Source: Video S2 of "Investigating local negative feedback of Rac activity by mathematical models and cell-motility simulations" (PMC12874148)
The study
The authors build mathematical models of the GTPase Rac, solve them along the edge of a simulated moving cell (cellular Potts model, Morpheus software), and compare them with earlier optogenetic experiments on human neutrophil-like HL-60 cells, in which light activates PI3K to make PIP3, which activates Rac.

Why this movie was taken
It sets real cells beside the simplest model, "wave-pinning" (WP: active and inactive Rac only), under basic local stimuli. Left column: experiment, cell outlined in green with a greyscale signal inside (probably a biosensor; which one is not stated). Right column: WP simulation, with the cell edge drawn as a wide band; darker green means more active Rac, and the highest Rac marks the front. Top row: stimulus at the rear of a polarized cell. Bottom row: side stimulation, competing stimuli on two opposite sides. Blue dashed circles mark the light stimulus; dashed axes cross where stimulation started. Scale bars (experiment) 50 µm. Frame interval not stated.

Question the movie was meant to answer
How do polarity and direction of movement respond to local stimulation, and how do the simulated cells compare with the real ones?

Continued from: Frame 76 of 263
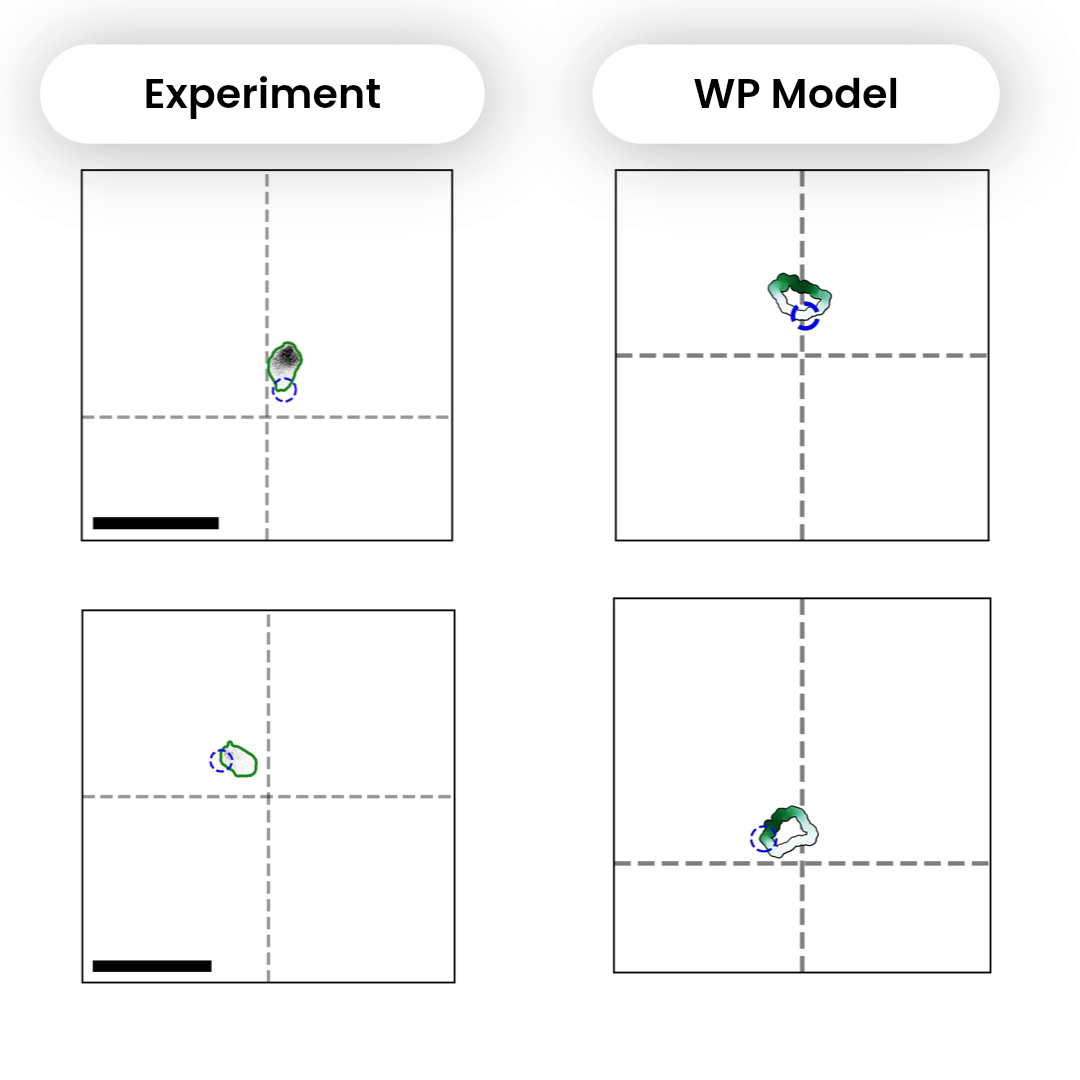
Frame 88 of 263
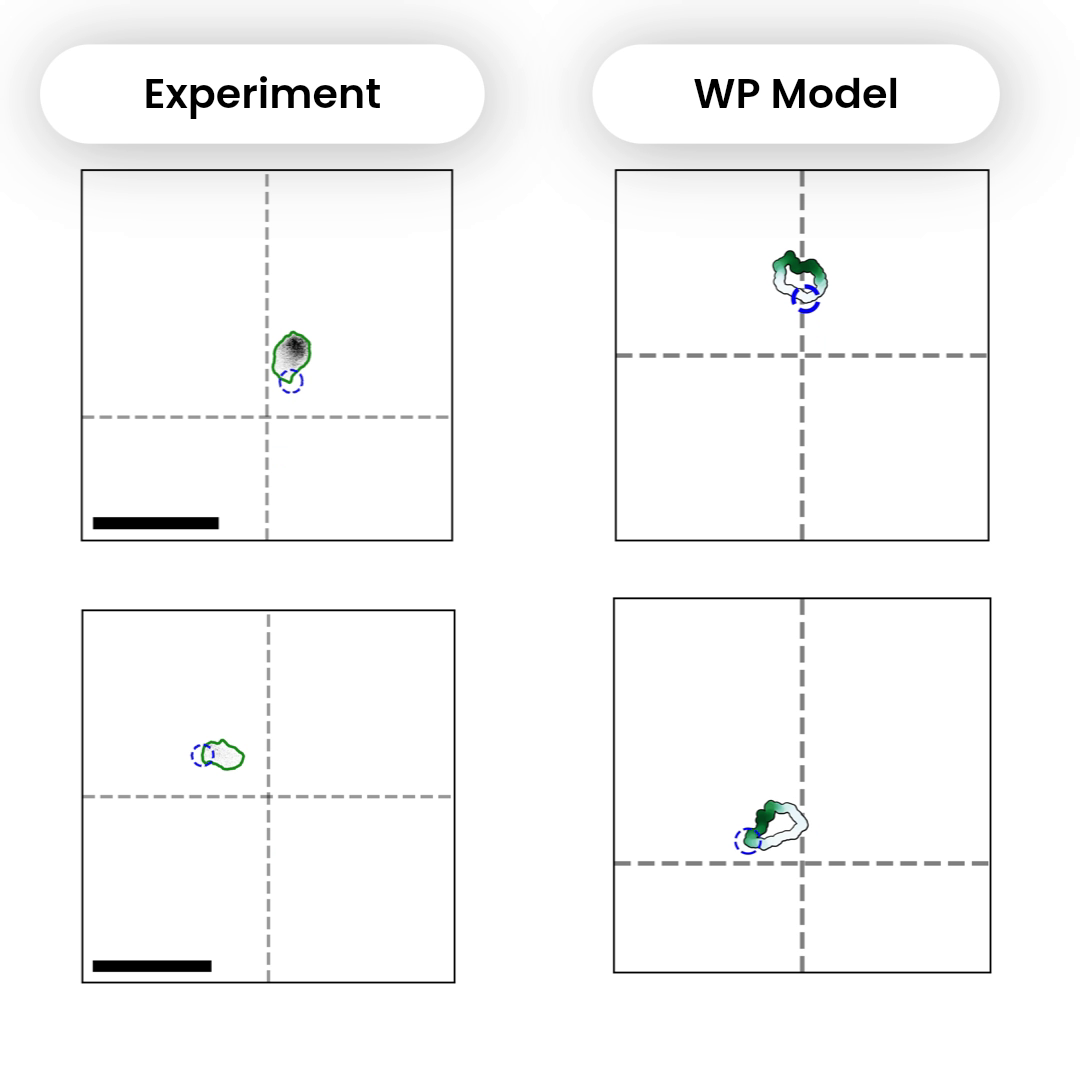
The side-stimulated cells have now largely turned: the lit flank acts as the front and the old front has become part of the side. The HL-60 cell advances about 8 µm at its lit end while its rear follows by about 5–6 µm, so protrusion again outpaces retraction and the cell re-elongates along its new axis. In the model, active Rac has drained from much of the former leading edge and forms one cap along the lit side, with a lobe reaching toward the light. Its peak lies just beside the spot, while the lit lobe is only intermediate. Light probably biases where the cap settles, with self-activation and the limited Rac supply setting its peak and extent.

Both rear-lit cells still keep their fronts. The HL-60 cell moves both ends about 4 µm forward, with a compact frontal signal and a pinched tail in the light. The model front advances and tilts, but its lit rear stays low in Rac even when the light shifts briefly toward one rear corner.

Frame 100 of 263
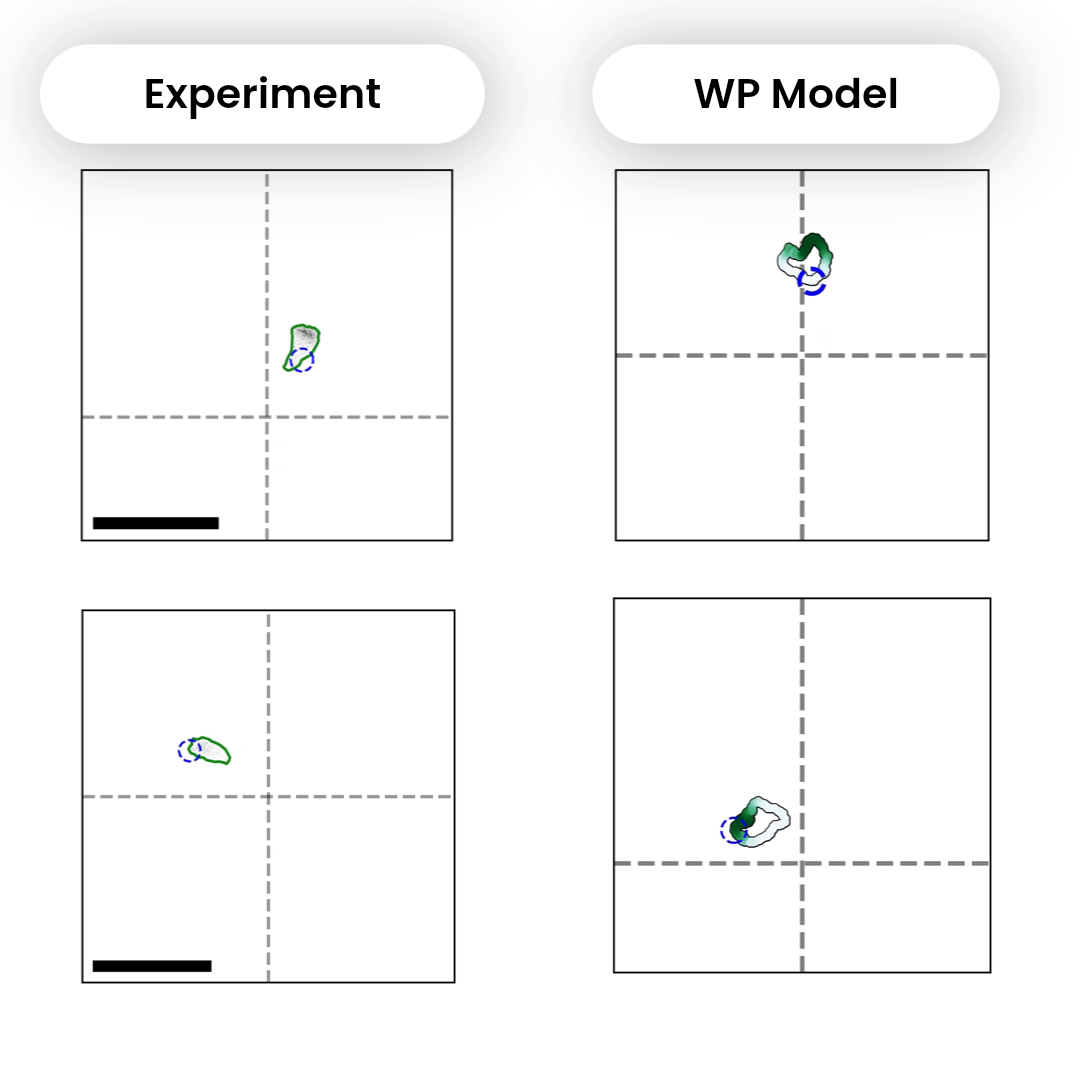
The side-stimulated cells now migrate steadily along their new axis. In the model, the Rac peak now reaches from beside the spot into the lit lobe, so the offset was probably a stage in the cap's slide. Active Rac keeps draining from the old front, now mostly pale, as expected when one cap draws on a conserved pool. The HL-60 cell moves both ends about 6 µm toward the light, smoothing into a blunt front and tapered tail: protrusion and retraction are now matched.

Rear light still fails to reverse either upper cell. The real front advances only about 3 µm and veers sideways, while the tail retracts about 5 µm and bends. Light now covers more of the rear body; the frontal signal fades to a thin band, as in an earlier reversible fading, with no rear peak. The cell's outline shrinks by about a fifth as the signal fades, and the published assay images a Rac sensor by TIRF (PMC10553818), so the front may be losing contact with the glass as well as active Rac. The model front splits into two lobes, then one takes the Rac peak while the other weakens, probably competition within one cap; the lit rear stays low.

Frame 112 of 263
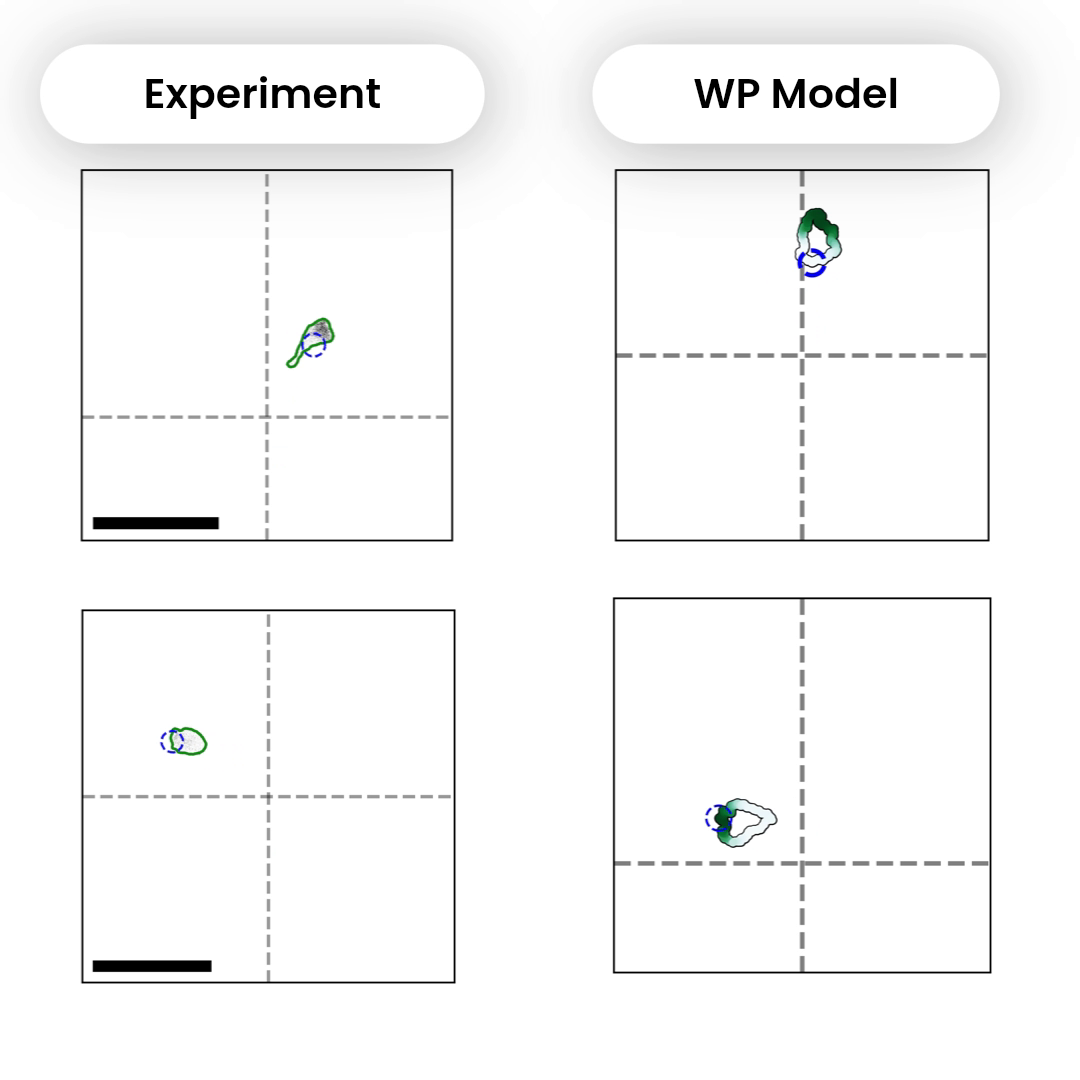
The fronts of both rear-lit cells recover as compact caps, so rear light still does not reverse them. The HL-60 cell advances its front about 6 µm diagonally, after a brief notch in the leading edge. Its tail tip moves only about 2 µm, stretching into a thin stalk with a small knob, probably because rear adhesion release lags. Its frontal signal regathers, so the fading was again temporary. Light now falls on the body just behind the front, making it a weaker test of the rear itself. In the model, the winning lobe surges ahead while its rival loses active Rac and withdraws, narrowing the cell around one cap. This supports competition for limited Rac; the lit rear stays low.

The side-stimulated HL-60 cell advances about 8 µm while its tapered tail comes in by about 10 µm, leaving a rounded body: it again moves by alternating stretch and retraction. In its simulated partner, the cap settles more evenly around the lit edge and a pointed, Rac-poor rear follows.

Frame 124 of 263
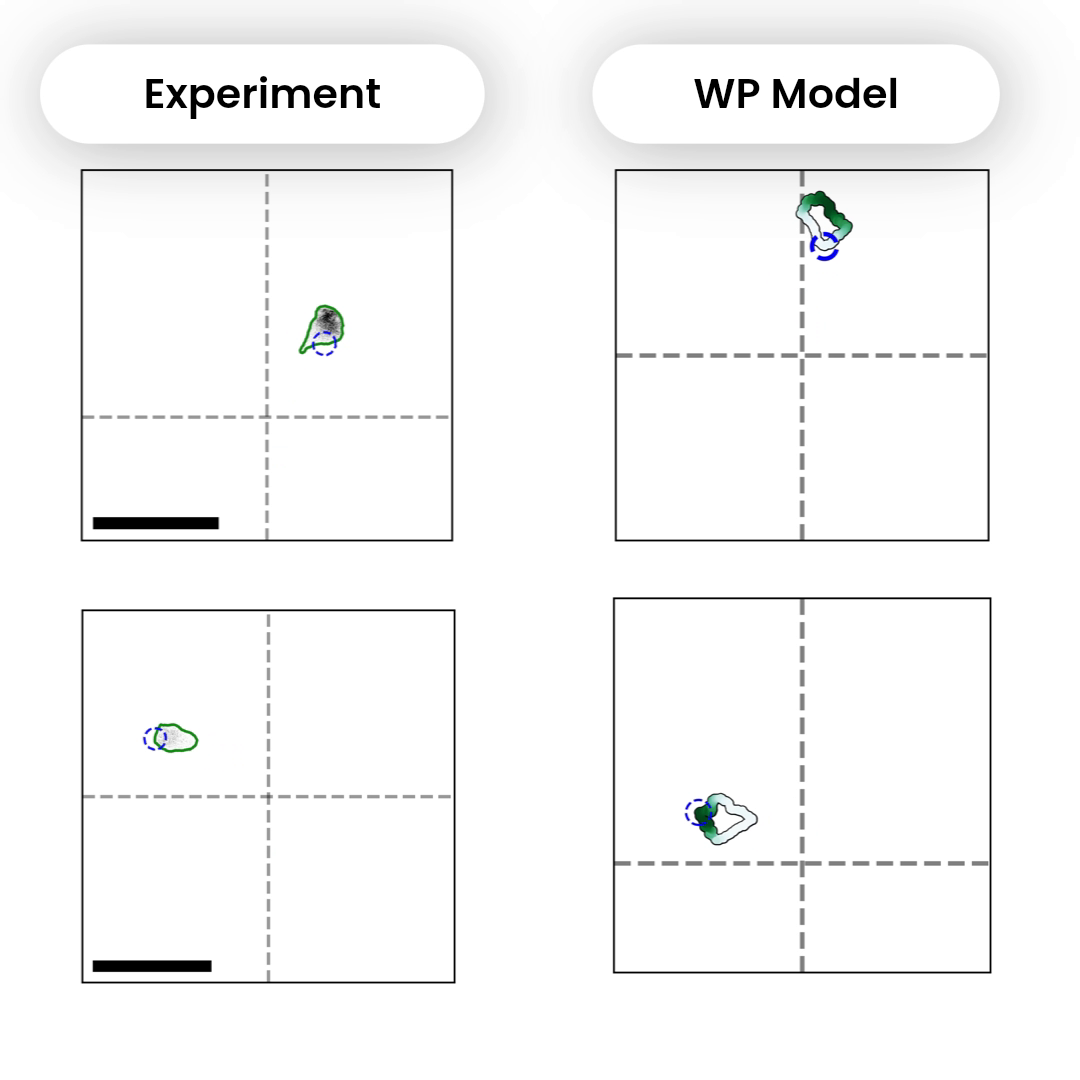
Rear light still does not reverse either upper cell. The HL-60 tail stays stretched while the front creeps on, then snaps in to a short spike. The tail tip gains about 7 µm overall against about 5 µm at the front, and the body broadens. This fits the delayed adhesion release suggested earlier. The frontal signal becomes darker and spreads back through the body, but still grades down toward the lit rear edge. The front is therefore reinforced, though rounding and thickening could also raise the signal. The light now lies beside the tail rather than on it.

In its simulated counterpart, the cap widens and slides onto one flank, where new lobes push out, while the opposite flank pales. This is the expected trade-off with a limited Rac supply; the lit rear stays low.

The side-stimulated HL-60 cell begins another stretch, advancing about 7 µm in front and 4 µm behind. The model cell briefly extends a Rac-rich nose into the light, then blunts it, keeping one cap and a Rac-poor tail. No opposing stimulus is visible.

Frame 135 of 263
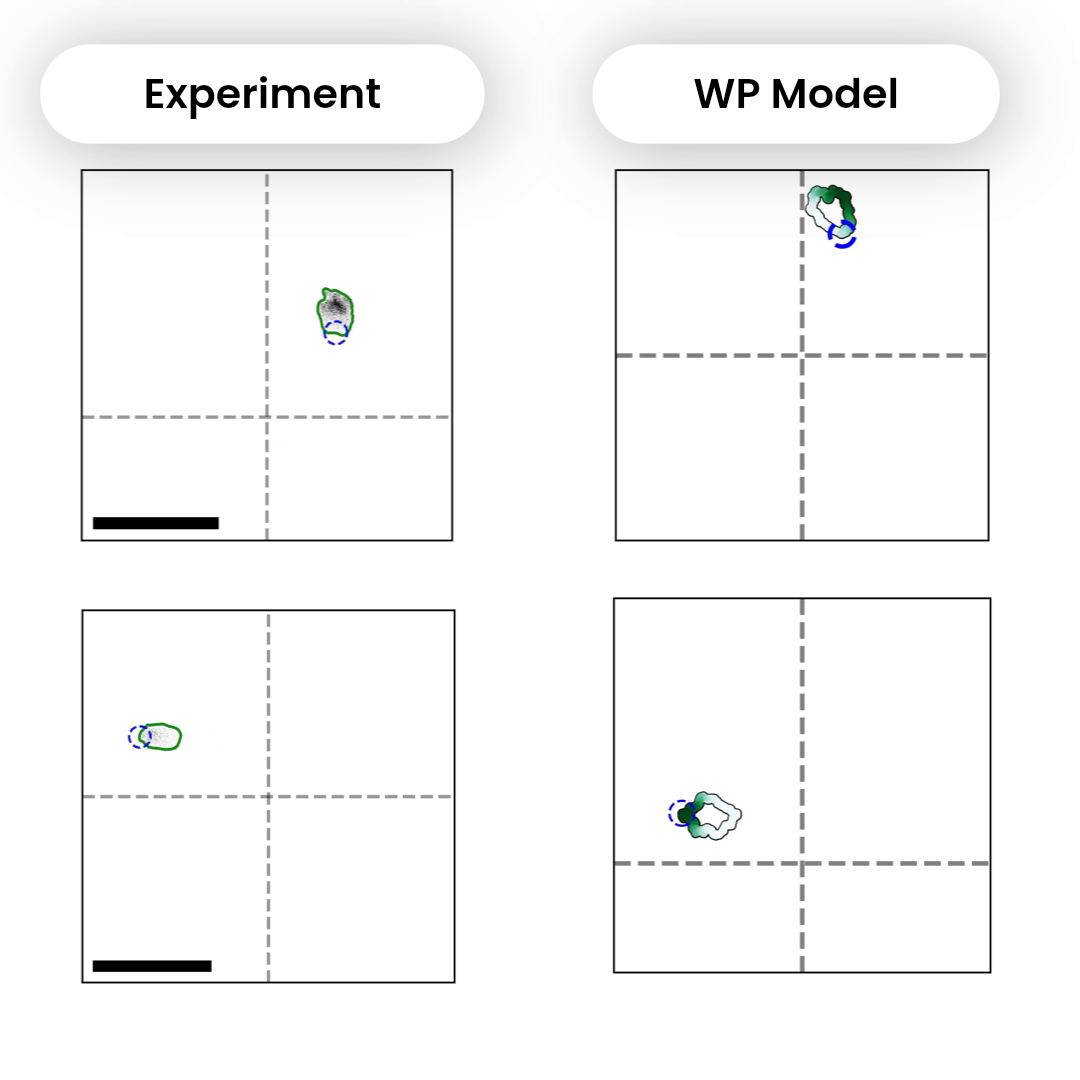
Rear light still does not reverse either upper cell, but in the model it now reaches the edge of the existing cap. As the light shifts toward one rear corner, active Rac extends down the adjoining flank and the lit rear rises from almost none to a low level. The opposite flank stays pale. This looks like the existing cap creeping toward the light, as in the side-stimulated model, with no second cap forming. The cap was already sliding this way, so the light may only be helping, and the body has just begun to drift that way.

The upper HL-60 cell first pulls in its tail spike, then pushes a small protrusion from one corner of its front, about 7 µm ahead. Its frontal signal still fades toward the lit rear, which is again under the light and is now blunt, showing no new front.

The side-stimulated HL-60 cell moves both ends about 7 µm toward the light, its tail rounding. The model gathers its Rac peak into one lit nose, and its pointed tail blunts. No opposing stimulus is visible.

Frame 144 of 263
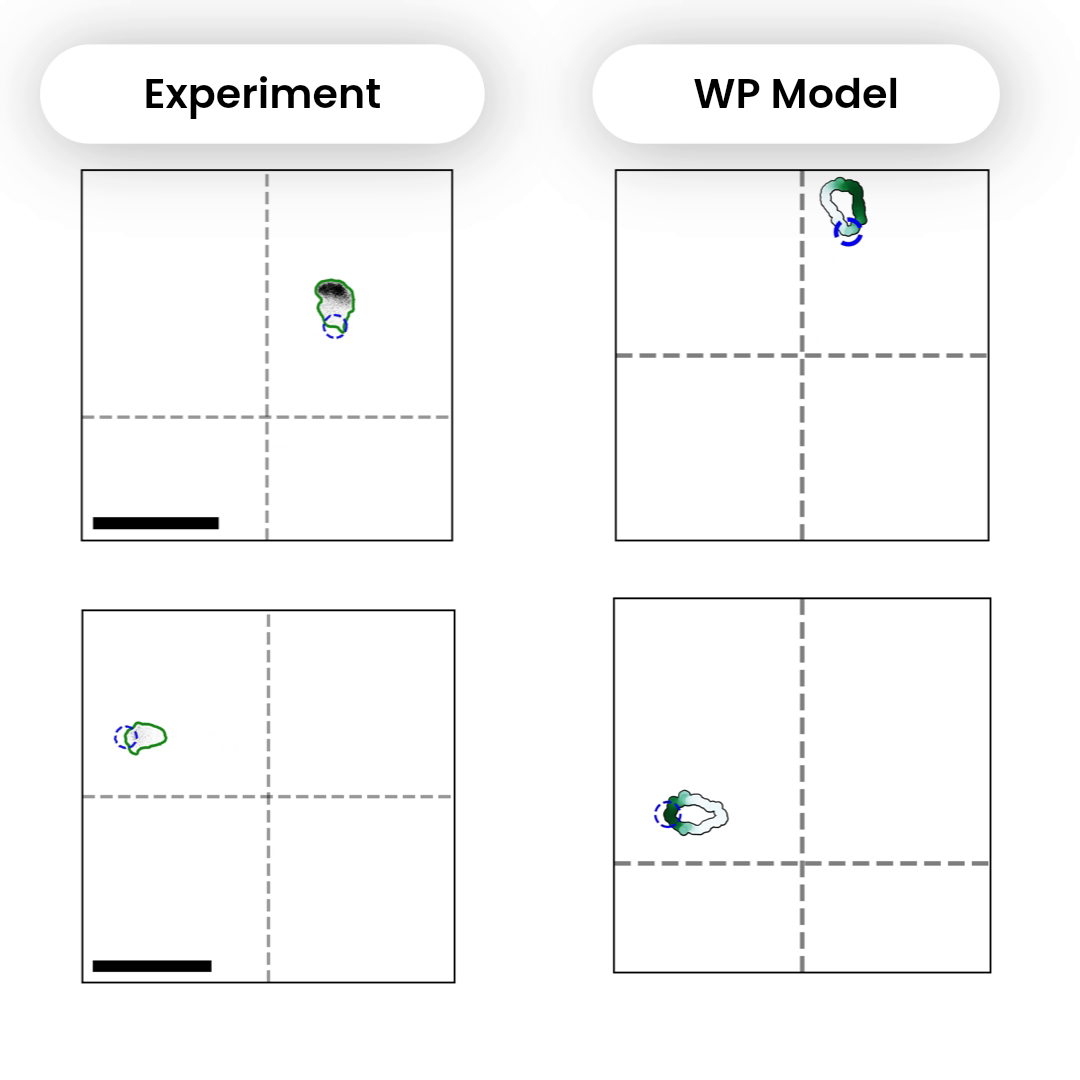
In the rear-stimulation pair, model and real cell now begin to diverge. The model's Rac cap keeps sliding toward the light: the flank carries the peak down to the rear corner, the lit rear rises only slightly and is still low, and the opposite flank stays pale. The cell now shifts sideways toward its Rac-rich flank while the lit rear hardly advances. With no second, separate peak, this is probably a gradual rotation of one cap, although its earlier drift still prevents crediting the light alone.

The HL-60 cell instead reinforces its old front. Its small corner protrusion broadens into a full leading lobe, and the signal moves from the body into a dense cap at that edge. The front advances about 3–4 µm and the lit rear narrows to a neck with no cap.

The side-stimulated HL-60 cell moves about 6 µm toward the light at both ends, its front flaring and its tail tapering. Its model partner spreads the lit nose into a blunt Rac-rich front. No opposing stimulus is visible.

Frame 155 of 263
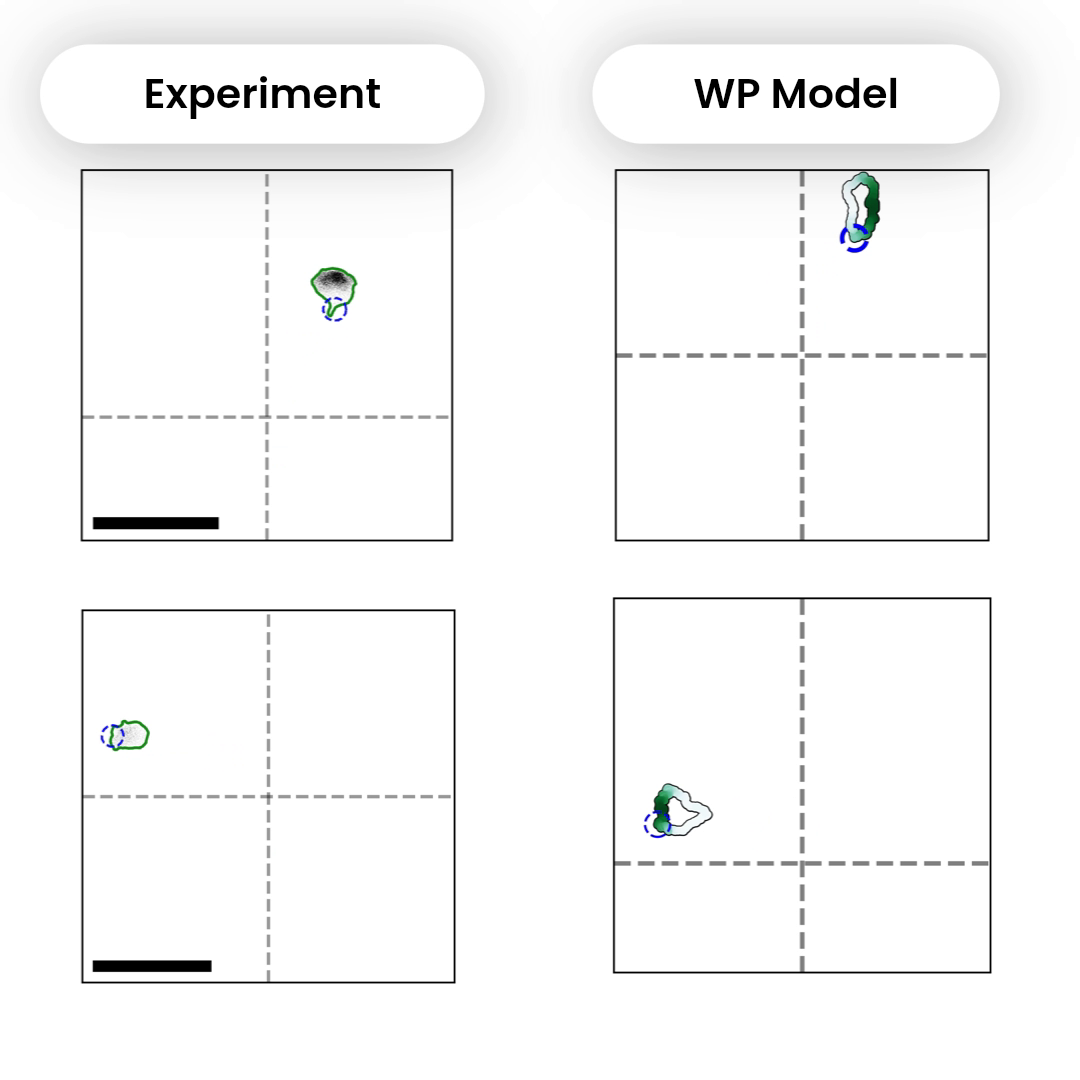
The rear-stimulated model is giving up its old direction, while the real cell is not. In the model, one continuous Rac cap now runs along the whole flank, with intermediate activity at both the old front and the lit rear. The Rac-rich flank pushes outward and the pale flank follows faster, so the cell narrows and travels sideways. Its lit end also creeps slightly backward, the first sign of protrusion toward the light. This strengthens the case for rotation of one cap, but the front has almost reached the edge of its panel; if the simulated space ended there, a wall could hinder its advance and exaggerate the turn.

The HL-60 cell keeps a dense frontal signal and fans out as its front advances about 5 µm. Its lit rear follows by about 6 µm, drawn into a thin tail spike with no second front.

The side-stimulated HL-60 cell moves about 6–7 µm at both ends, its tail rounding up. In its model partner, the Rac-rich front widens across the direction of travel behind a pointed, Rac-poor tail. Light now covers one front corner, yet the peak spans the middle of the cap. No opposing stimulus is visible.

